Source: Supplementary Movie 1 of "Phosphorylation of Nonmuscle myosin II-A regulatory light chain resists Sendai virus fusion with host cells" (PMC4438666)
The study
The authors infect cultured cells with Sendai virus, an enveloped virus that enters by membrane fusion, and test what the host cell's nonmuscle myosin II does in binding, fusion and virus release, using inhibitors, siRNA and mutant light chains.

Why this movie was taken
It is one of a pair comparing infected Chinese hamster ovary (CHO) cells treated with (-) blebbistatin, a nonmuscle myosin II inhibitor, with vehicle-treated infected cells. This file is probably the blebbistatin one, judged from file order and cell shape; the frames carry no treatment label, so this is not certain. Single grey transmitted-light panel, with no fluorescent marker, so virus and membranes are not labelled. Cells were kept at 37 °C in 5% CO2. Frames are about 2 min apart; the printed clock runs from 0 to about 14 h 8 min (the legend says 12 h). Scale bar 10 µm. Red marks present in the last frame are not explained in the legend.

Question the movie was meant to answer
Does membrane mixing occur between infected cells under this treatment, and if so, when and where?

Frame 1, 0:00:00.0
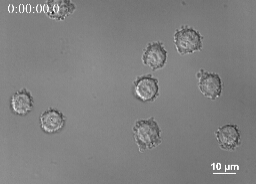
These are Chinese hamster ovary cells, each enclosed by a plasma membrane over a cortex of actin and nonmuscle myosin II, whose pulling sets cortical tension, rounding, blebbing and retraction of the cell's rear. Sendai virus is known to bind sialic acid on the surface through its HN protein and fuse at the plasma membrane through F. Infected cells can later display HN and F themselves, and incoming particles can also bridge neighbours, so either route could join two cells if their membranes touch. Blebbistatin holds myosin II in a state that binds actin weakly, so the experiment asks whether cells with a slack cortex mix membranes, and when. Nothing in this frame shows that drug or virus is present yet.

At the start the cells are single and barely spread: nine are in view, roundish and about 10–12 µm across, with no broad lamella, as expected of cells recently plated or still loosely attached. Short knobs and folds cover their edges, probably spare membrane in small blebs, ruffles or microvilli; blebs would mean an actively contracting cortex, but one frame cannot say which they are. Clear gaps separate even the closest neighbours, so no cell–cell fusion is under way among them. Virus is unlabelled, so infection cannot be judged from the image.

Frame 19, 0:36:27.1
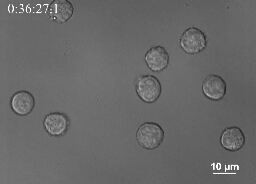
Blebbistatin has switched off the cells' blebbing. For the first 28 minutes the cells blebbed continuously, with rounded bulges appearing and vanishing at changing sites between frames. In other cells, myosin II contraction raises internal pressure, membrane lifts off the cortex, and an actomyosin shell then pulls the bleb back in; the knobs seen at the start were probably largely such blebs. The movie announces (-)-blebbistatin addition between 0:28 and 0:32, so the opening minutes are the untreated baseline.

By 0:32, the first view after addition, outlines are already nearly smooth, and by 0:36 all nine cells are rounded, with only faint roughness on a few. Such quick, uniform loss fits a relaxed cortex that no longer drives blebs; in melanoma cells, 25–50 µM blebbistatin stops blebbing within about 20 minutes [PMC4886532]. Handling alone is a poor explanation, because the vehicle cells of the companion movie keep ragged, blebbing edges across a similar break in recording. The cells have not spread, and the closest pair, whose blebs had nearly met, remain separate, with no fusion.

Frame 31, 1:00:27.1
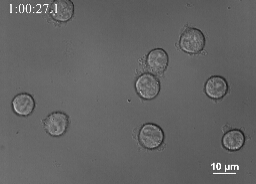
The cells have begun to spread, pushing out thin, ragged skirts of membrane while their bodies stay round. The upper-right cell shows the first of these at about 0:44. By 1:00 most cells have one, in patches rather than all the way round, while the far-left cell remains smooth. Actin polymerization at the edge probably drives these lamellipodium-like sheets along the substrate. In other cells, blebbistatin favours such spreading because less myosin II tension opposes it, but ordinary attachment after plating could also contribute. The large blebs have not returned, which supports a lasting loss of cortical contraction.

The closest pair has drawn together. The upper cell's fringe widens from about 0:52, and by 1:00 it reaches the lower cell, so their edges appear to touch or overlap. This gives viral fusion proteins, if present, a possible contact site. The lower cell's boundary is still distinct and the bodies remain separate, so contact is not yet visible fusion; unlabelled membranes cannot reveal early lipid mixing.

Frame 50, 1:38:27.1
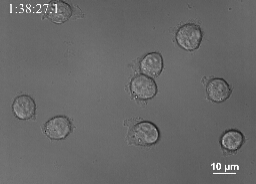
The cells are now probing and beginning to flatten, but most of their protrusions do not last. The lower cell of the pair sends a ragged process away from its partner at about 1:22 and has largely lost it by 1:28, while the lower-right cell's fringe moves from its top to its right side and then underneath. Actin assembly probably keeps starting sheets that fail to adhere firmly and collapse; turnover despite the inhibitor suggests that withdrawal needs little myosin II pulling, though residual activity is possible.

Two cells commit further. From about 1:34 the bottom-centre cell's body thins into a widening sheet on one side, exposing granules as its thick rim fades there, and the upper-left cell fans out. Even the far-left cell now has a small fringe.

The pair's bodies now abut, tightening the earlier fringe contact. A distinct boundary persists between them, so the cytoplasms show no visible merging; lipid mixing alone would be invisible here.

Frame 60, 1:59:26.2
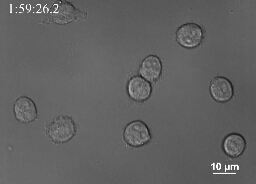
Sendai virus reaches the cells only now: the movie announces virus-containing medium, still with (-)-blebbistatin, between 1:50 and 1:55. Everything before was myosin inhibition without virus, so the pair's contact formed without viral proteins. HN can now bind surface sialic acid and F can fuse envelopes within minutes, whereas newly made HN and F should take hours.

After the addition, several cells have pulled in their sheets. The bottom-centre cell still had a wide fringe at 1:48 and a reduced one at 1:50, but is compact by 1:55, so its flattening was not a lasting commitment. Flow or fresh medium probably detached weak adhesions; virus binding could contribute, but this fringe and the lower-right cell's were already shrinking beforehand. Blebs do not return broadly, so the cortex probably stays relaxed. Meanwhile the upper-left cell keeps spreading, with tapered processes on both sides, and the lower-left cell flattens, its rim fading into a ragged edge by 1:59.

The pair still abut across a sharp boundary, so their cytoplasms have not visibly merged.

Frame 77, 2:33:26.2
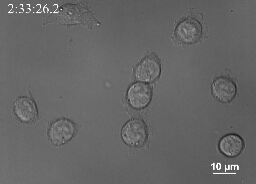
About half an hour after virus addition, the cells have resumed spreading, so the earlier withdrawal was temporary and fits disturbed adhesion better than lasting arrest by virus. Actin assembly is probably rebuilding sheets against a slack cortex: ragged fringes return on most cells, while the lower-right cell stays compact. Turnover continues, as the bottom-centre cell's downward process at 2:11–2:13 is lost by 2:17, before a new fringe grows along its side. The upper-left cell has flattened into a broad sheet with little thick rim left, but the lower-left cell has kept a rounded body rather than flattening further.

In the pair, the lower cell has shifted downward while staying attached, and a distinct boundary still crosses their contact. Bound particles could already be fusing with each cell, or mixing lipids unseen, but no cytoplasmic merging is visible and all nine cells remain separate. Thin protrusions now narrow the gap between the pair and the bottom-centre cell, a possible new contact.

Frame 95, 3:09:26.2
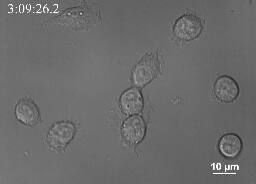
The three central cells now form a chain, joined by adhesion rather than visible fusion. The bottom-centre cell reaches the lower cell of the pair by about 2:49–2:53, and their bodies press together across a dark, distinct boundary. About an hour after virus addition, HN on bound particles could be helping to hold these membranes together, but the first pair touched before any virus arrived, so ordinary adhesion would suffice.

The upper cell has polarized: its thick rim fades from about 2:43 as a ragged sheet spreads away from its partner, probably driven by actin assembly. Its rear tapers and the contact shrinks to a narrow neck, so the membranes hold under the pull, with no widening cytoplasmic bridge; a small pore or lipid mixing would go unseen. The bottom-centre cell likewise grows a tail on its free side. The far-left cell extends a thin process toward the lower-left cell from about 2:59, a possible new contact. The lower-right cell remains compact.

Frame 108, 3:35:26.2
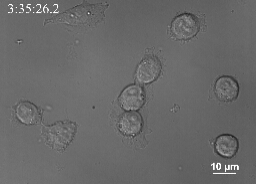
The far-left and lower-left cells have made a new contact, and the lower-left cell now flattens. The far-left cell's thin process meets its neighbour's edge by about 3:17 and persists; by 3:35 the neighbour's thick rim has mostly faded and a pointed corner extends to meet it. Adhesion at this tether probably anchors that corner while actin assembly spreads the cell. The far-left body stays round and distinct, so the link is contact, not visible fusion.

The three-cell chain instead compacts. The upper cell's sheet shrinks and its body rounds, shortening the neck, so the polarization I described did not last. The bottom-centre cell loses its tail by about 3:21, then regrows a fringe underneath. Weakened front adhesion and elastic recoil could draw the cells together, with residual myosin possible. About 100 minutes after virus addition, boundaries still cross both chain contacts; lipid mixing remains untested.

The upper-left cell lengthens into a flat spindle with tapered ends.

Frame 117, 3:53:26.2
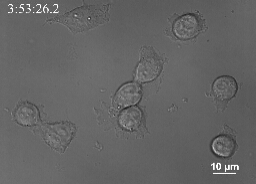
Adhesion and actin-driven spreading are enlarging the cell contacts, but about two hours after virus addition none has visibly become cytoplasmic fusion. The lower-left cell's corner grows from a pointed tip into a broader sheet reaching its far-left neighbour by 3:53, so the thin tether becomes a wider junction, while the neighbour's round body keeps its rim. In the chain, the middle cell elongates obliquely and presses along more of the bottom-centre cell, yet a dark boundary still separates them. A slack cortex probably lets these bodies conform to each other; HN bridging could help, and lipid mixing would go unseen.

The upper cell again polarizes away from its partner, with its sheet fluctuating before broadening by 3:53, so its front reforms repeatedly at the same free side. The right-hand cell puts out a downward fringe by 3:45, and the long-compact lower-right cell has one by 3:53, so both can still spread. The upper-left cell has widened from its spindle shape.

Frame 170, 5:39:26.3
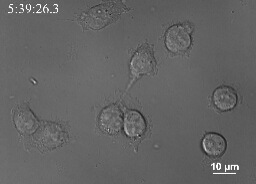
The middle cell has moved away from the upper cell, drawing the contact between them into a long thin tail. Between 3:53 and 5:39 the middle cell shifts about 12 µm, behind a broad sheet on its free side, and comes to lie beside the bottom-centre cell; the upper cell shifts only about 4 µm, although its front sheet stays active. Their centres separate from about 14 to 27 µm. The tail is drawn out by 5:13 and is still there at 5:39, only fainter toward its far end. Weak myosin II probably leaves this adhesive trailing end slow to retract, so it stretches between cells pulled apart by actin-driven spreading.

By 5:29–5:33 the bottom-centre cell sends up a pointed process that meets the tail's tip, then partly withdraws it by 5:39. This favours an adhesive link, with no sign of a widening cytoplasmic channel. The lower two cells are still divided by a dark boundary nearly four hours after virus addition. The far-left cell has lost its round shape and broadened its junction with its neighbour, though an edge remains between them. The upper-left cell has migrated toward the centre, trailing a fine fibre, while both right-hand cells stay compact. Lipid mixing remains untested.

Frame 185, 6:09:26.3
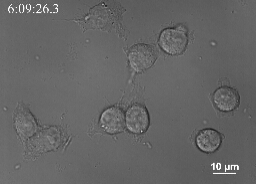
The upper cell is rounding up, while its tail shortens and starts to let go. Its ragged front sheet is largely lost by 5:53, and by 6:05–6:09 the tail ends in a small swelling, with only faint strands reaching toward the lower two cells. Elastic recoil after adhesions weaken, or residual myosin, probably suffices for this slow retraction. It also argues against a wide cytoplasmic bridge.

The upper-right cell closes on its free side, and by 6:09 their edges nearly touch, a new potential fusion site. The lower two cells redirect their spreading: the downward process fades as a faint fringe grows toward the tail. Over four hours after virus addition, newly made HN and F are becoming plausible, yet a dark boundary still divides them, and an edge remains in the left pair. The top cell flattens toward the upper cell.

Drifting micrometre-scale rods, possibly bacteria, are too large to be virions.

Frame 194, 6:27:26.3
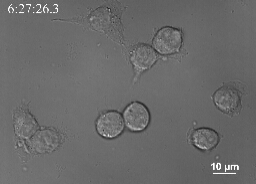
The lower two cells have let go of the upper cell and rounded into smooth spheres, probably because they are entering mitosis. The right one of these two cells first renews the link, pushing a process upward that meets the tail's tip around 6:13–6:15 as its own body is drawn into a teardrop. A gap opens by 6:21, and the process then withdraws, which fits an adhesive tether better than a cytoplasmic channel. By 6:27 both lower cells are nearly spherical with thick rims, their sheets gone and their nuclear outlines no longer clear, and the broad flat face between them has narrowed to a notched contact. Mitotic cells are known to weaken substrate adhesion and round up, partly by swelling, so reduced myosin II need not prevent it; simple detachment is the alternative. Each cell rounds as a separate body, so wide cytoplasmic fusion is unlikely here; lipid mixing is still unseen.

Contacts are meanwhile gained elsewhere. The upper-right cell now presses against the upper cell across a distinct boundary, and the top cell sends a tapered process almost to that same partner. The left pair remains divided.

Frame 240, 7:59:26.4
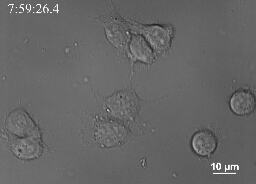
The two lower central cells have probably gone through mitosis without dividing, as expected when myosin II cannot power the cleavage furrow. The right one shows a bright bar across its sphere at 6:33–6:35, resembling a metaphase plate; the bar then vanishes and a sheet spreads from one side while the rest stays rounded and puckered until about 7:13. The left one becomes angular with an internal ridge. By 7:19 just two flattening cells remain, one above the other, where two daughters from each would be expected. In the vehicle movie, cells cleave into two round daughters within about 10 minutes of such a plate, and blebbistatin is known to block cytokinesis [PMC4886532].

Both cells then spread thin, sending out fine processes. The dark line between them is partly blurred by 7:49–7:59, about six hours after virus addition; early fusion is possible, but thin overlapping edges also lose contrast and two bodies remain.

The top cell has joined the upper and upper-right cells by 7:33. The latter two press together across a sharp boundary, while by 7:59 the upper-right cell spreads a sheet over its neighbour toward the top cell. The cluster's tail again approaches the lower cells. In the left pair, the boundary shows only partway across beneath a smooth shared outer edge, not yet distinguishable from overlap.

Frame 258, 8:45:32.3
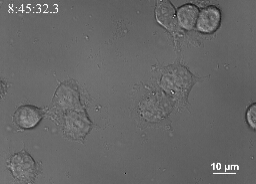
The two lower central cells keep separate cytoplasms: a distinct boundary is visible between them again from 8:11, so the blurring I flagged at 7:59 was probably overlapping thin edges, not early fusion. The upper one spreads into an angular shape. At 8:31 its margin peaks toward the cluster's tail, then rounds off as the link weakens by 8:45, so this contact again behaves like a reversible adhesion.

In the cluster, the upper and upper-right cells round up individually and their broad contact shortens, with a dark boundary between them. Wide cytoplasmic fusion is therefore unlikely nearly seven hours after virus addition. Their neighbour, the former top cell, stays flattened.

The left pair is the more ambiguous site, because both cells flatten and the line between them fades by 8:45. Two bodies and an edge notch remain, so overlap would suffice; lipid mixing is untested. The field has shifted, revealing a round neighbour tethered to this pair, probably from an earlier contact outside the view.

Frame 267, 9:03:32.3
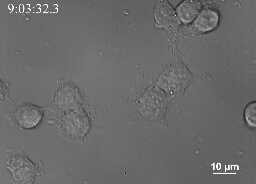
The flattened cluster cell and the upper of the two lower central cells rebuild their link by protruding toward each other. The cluster's fringe becomes more ragged and extends from about 8:55, and the lower cell's margin rises to meet it. By 9:03 a granular tail runs to that cell's peaked corner. Actin assembly probably drives both protrusions, with adhesion holding them where they meet. This contact has formed and failed repeatedly, and it narrows to a faint strand, so a reversible tether explains it better than a cytoplasmic channel.

In the left pair, a dark line again separates the two bodies by 9:03, so the fading I flagged at 8:45 was probably overlap or thin edges rather than fusion. Their round neighbour relaxes from a teardrop toward a sphere while its tether thins, which suggests less pull at that contact.

Boundaries also persist in the lower central pair and between the two rounded cluster cells. About seven hours after virus addition, no cytoplasmic merging is visible; lipid mixing remains untested.

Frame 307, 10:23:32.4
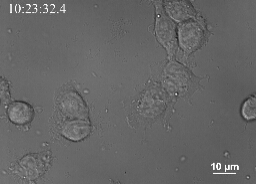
Actin-driven spreading and adhesion have turned the thin central tether into a broad cell–cell junction. By 9:57 the flattened cluster cell's tail has thickened into a wide neck reaching the upper of the two lower central cells. At 10:01–10:03 no clear boundary crosses it, so early fusion is possible, but by 10:19–10:23 the neck has narrowed and the lower cell's edge is again visible. Overlapping sheets therefore remain more likely than a cytoplasmic channel. The two rounded cluster cells flatten again; from about 10:07 one tapers toward the same lower cell, its tip close to touching by 10:23. A dark boundary still separates it from the cluster cell beside it.

The left pair's dividing line sharpens as its lower cell rounds, strengthening the case against fusion there. Their round neighbour has swapped partners, losing that tether and adhering to the cell beyond it, another reversible contact.

About 8.5 hours after virus addition, no lasting cytoplasmic merging is visible; lipid mixing remains untested.

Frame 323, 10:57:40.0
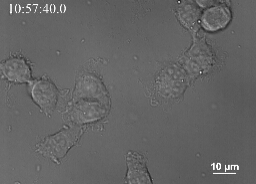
One cluster cell is now dividing its chromosomes, while the cells around the left pair build a wider contact network. The tapering cluster cell reaches the upper of the two lower central cells by 10:31–10:35, then draws into a smooth sphere. At about 10:47 a bright bar crosses it, resembling a metaphase plate; the bar is gone by 10:51 and the link is apparently lost by 10:57. Mitosis therefore still starts more than ten hours into blebbistatin, about nine hours after virus addition. The flattened cluster cell keeps its narrow neck.

The flattened cell below the pair pushes a ragged process toward it at 10:31, and by 10:41–10:47 this has become a sheet reaching the pair's lower cell, where it stays. That lower cell flattens again and spreads toward the tethered round neighbour. The neighbour first probes downward, then by 10:57 extends thin protrusions that approach or touch it. Each new junction is a possible fusion site, with virus-made HN and F plausible by now, yet a dark boundary still crosses most of the pair.

Between the lower central cells the boundary is now faint, but two bodies remain; similar blurring resolved before, so overlap is likelier than cytoplasmic merging. Lipid mixing remains untested.

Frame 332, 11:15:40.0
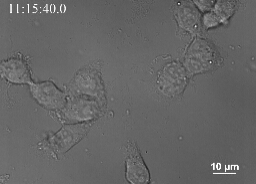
The rounded cluster cell is attempting cytokinesis and has not completed it. It elongates by about 11:01, indents on one side by 11:07 and is bilobed by 11:13–11:15, nearly half an hour after the plate-like bar. Vehicle cells in the companion movie pinch into two round daughters within about 10 minutes of a plate, so this slow, uneven furrow fits a contractile ring short of myosin II force, although a large bulge could look similar.

The round neighbour has joined the left pair through a broad junction, making a chain of touching cells. Its thin protrusions bridge the gap by about 11:01–11:05. Its body then stretches along them and its thick rim fades, so that by 11:13–11:15 it lies against the pair's lower cell. Actin-driven spreading and adhesion probably pull it flat, while its other end keeps the narrow tether to the far cell. The new interface is granular and only partly outlined, so it is a possible fusion site more than nine hours after virus addition, but overlapping sheets would look the same. The pair's own dark boundary shortens yet remains.

The lower central cells instead compact. The lower one loses its ragged fringe, and a notched edge between them is clear by 11:05, which supports overlap as the cause of the earlier blurring. It then begins a new fringe on its upper side. Lipid mixing remains untested.

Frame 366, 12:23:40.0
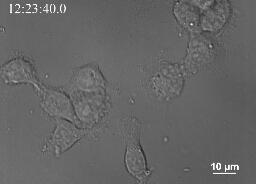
The dividing cluster cell has failed to split: its two lobes merge back into one oval body by about 11:49, so the furrow regressed, leaving one cell where two were due. Failed cytokinesis under blebbistatin is the likeliest reading and should leave two nuclei. The upper of the two lower central cells, which rounded like a mitotic cell at about 6:27, now shows two round nuclei side by side within one outline from about 11:43, so its two nuclei probably come from failed division rather than fusion.

The round neighbour has wedged itself between the pair's lower cell and the flattened cell below, and its junctions now look like adhesions. A long, sharp dark boundary runs along its contact with the pair's lower cell from 11:57 through 12:23, so the granular interface I flagged at 11:15 was probably overlap. A shorter boundary marks its contact with the cell below. As its body shifts toward the pair, the tether to the far-left cell stretches into a longer, strand-like neck but holds. Within the pair, the dark boundary fades after about 12:09, leaving a bright edge beneath the upper body; two bodies remain, so overlap still suffices.

The bottom cell pushes out a broad sheet and keeps a narrow rear, probably through actin assembly with weak rear retraction. About 10.5 hours after virus addition, cytoplasmic merging is not evident; lipid mixing remains untested.

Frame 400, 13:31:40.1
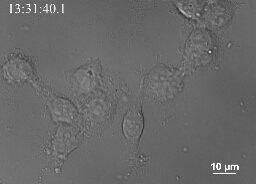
The bottom cell is crawling toward the gap between the left group and the lower central cells. Its body advances about 15 µm in 68 minutes behind a thin front sheet, dragging a ragged rear, probably because actin assembly and adhesion drive the front while weak myosin II leaves the tail slow to release. From about 13:15 a fine process rises from its front, and by 13:31 it runs along the edge of the lower central cell, a likely new contact bridging the two groups.

The left pair is now the strongest fusion candidate. Its lower cell flattens, losing the thick rim, and from 13:05 no clear boundary separates two nuclei lying in similar granular cytoplasm. About 11.5 hours after virus addition, newly made F could explain this, but overlapping thin sheets could too. The wedged neighbour keeps a dark edge and so remains distinct.

The two lower central cells draw apart into a narrower, granular neck, as expected of stretched adhesion. Lipid mixing remains untested.

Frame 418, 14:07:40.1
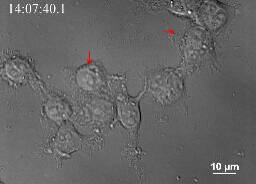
The crawling cell has reached the left group and now bridges it to the lower central cell. Its fine process stands clear of the central cell around 13:41–13:47, so the contact I called likely at 13:31 was at best brief. By 13:57–14:03 it reaches that cell again, while a second arm meets the pair's advancing sheet. The concave edge between the arms suggests membrane under tension between adhesions. A dark boundary with the pair's lower cell argues against wide fusion there, and the ragged tail still lags, as expected with weak myosin II.

The left pair remains the best fusion candidate about 12 hours after virus addition. Its two nuclei still share granular cytoplasm with no clear boundary, a state now lasting an hour, but they have not drawn together and overlapping sheets remain possible. The lower central cell shows two large nuclei at 13:39–13:47 and its upper neighbour also holds two; both probably come from failed division, so two nuclei alone cannot be counted as fusion.

One arrow marks the left pair's upper cell and the other the edge of the upper, binucleate central cell near its junction with the cluster. They are probably sites the authors considered important, but do not by themselves establish fusion. The movie therefore shows extensive, dynamic contact without proven cytoplasmic merging; lipid mixing would need a membrane dye.

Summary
Actin assembly pushes cell edges outward, while myosin II pulls on the cortex, the rear and the cleavage furrow. For the first 28 minutes, untreated CHO cells bleb continuously. After (-)-blebbistatin is added (announced between 0:28 and 0:32), the cells are smooth by 0:36, as expected of a cortex too slack to drive blebs. Thin sheets then spread and collapse repeatedly, and one pair touches by about 1:00, before any virus. Virus arrives between 1:50 and 1:55. Several cells briefly withdraw, then spread again by 2:33. From 3:09 the cells form chains whose contacts often prove reversible: a tail stretched by 5:39, mainly because its partner moved away, lets go by 6:27. The two lower central cells then round up; one shows a plate-like bar at 6:33–6:35, yet two cells, not four, flatten by 7:19. A cluster cell repeats this from 10:47, its furrow regressing by 11:49. By 14:07 the cells in view form two groups bridged by a crawling cell. Contact therefore grows extensively despite myosin inhibition, while cell division appears to fail.

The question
The movie answers partly. Title cards confirm (-)-blebbistatin, and the authors' legend reports membrane mixing within 12 hours of infection, but lipid mixing cannot be seen here without a membrane dye, so no onset can be given. Cytoplasmic merging is not established. Boundaries blur at 7:59, 8:45 and 10:01, then are visible again by 8:11, 9:03 and 10:19 respectively, favouring overlap. The best candidate is the left pair: divided at 10:23, it shows two nuclei in similar granular cytoplasm without a clear boundary from 13:05 to 14:07, about 11–12 hours after virus, and neither cell was seen to round up for division. One arrow marks this pair. The other points to the edge of a binucleate central cell near its junction with the cluster; its two nuclei probably come from failed division. Vehicle cells also form clusters, but keep ragged edges and divide cleanly, so contact itself does not require blebbistatin.

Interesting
First, mitosis continues but cytokinesis seems to fail. Plate-like bars appear at 6:33–6:35 and 10:47, the second followed by a one-sided furrow that regresses; binucleate cells are visible later, as the authors' legend attributes to blebbistatin. Vehicle cells cleave within about 10 minutes of a plate. I am fairly confident for the cluster cell, less for the lower central pair. Such cells could mimic syncytia; labelled nuclei, two-colour cytoplasmic mixing and uninfected blebbistatin controls would separate division failure from fusion.

Second, rear release survives blebbistatin. The tail stretched at 5:39 shortens by 6:09 and detaches by 6:27, as its partners round up, probably for mitosis. Elastic recoil, mitotic loss of adhesion or residual myosin could suffice; I am fairly confident of the release, but not of its cause. Traction-force imaging across blebbistatin doses, with phospho-light-chain measurements, would test this.

Third, several cells withdraw their sheets around virus addition (1:50–1:55), then spread again by 2:33. Medium flow is likelier than virus signalling, because at least two fringes were already shrinking. Adding virus-free or UV-inactivated virus medium at the same flow would separate these causes.

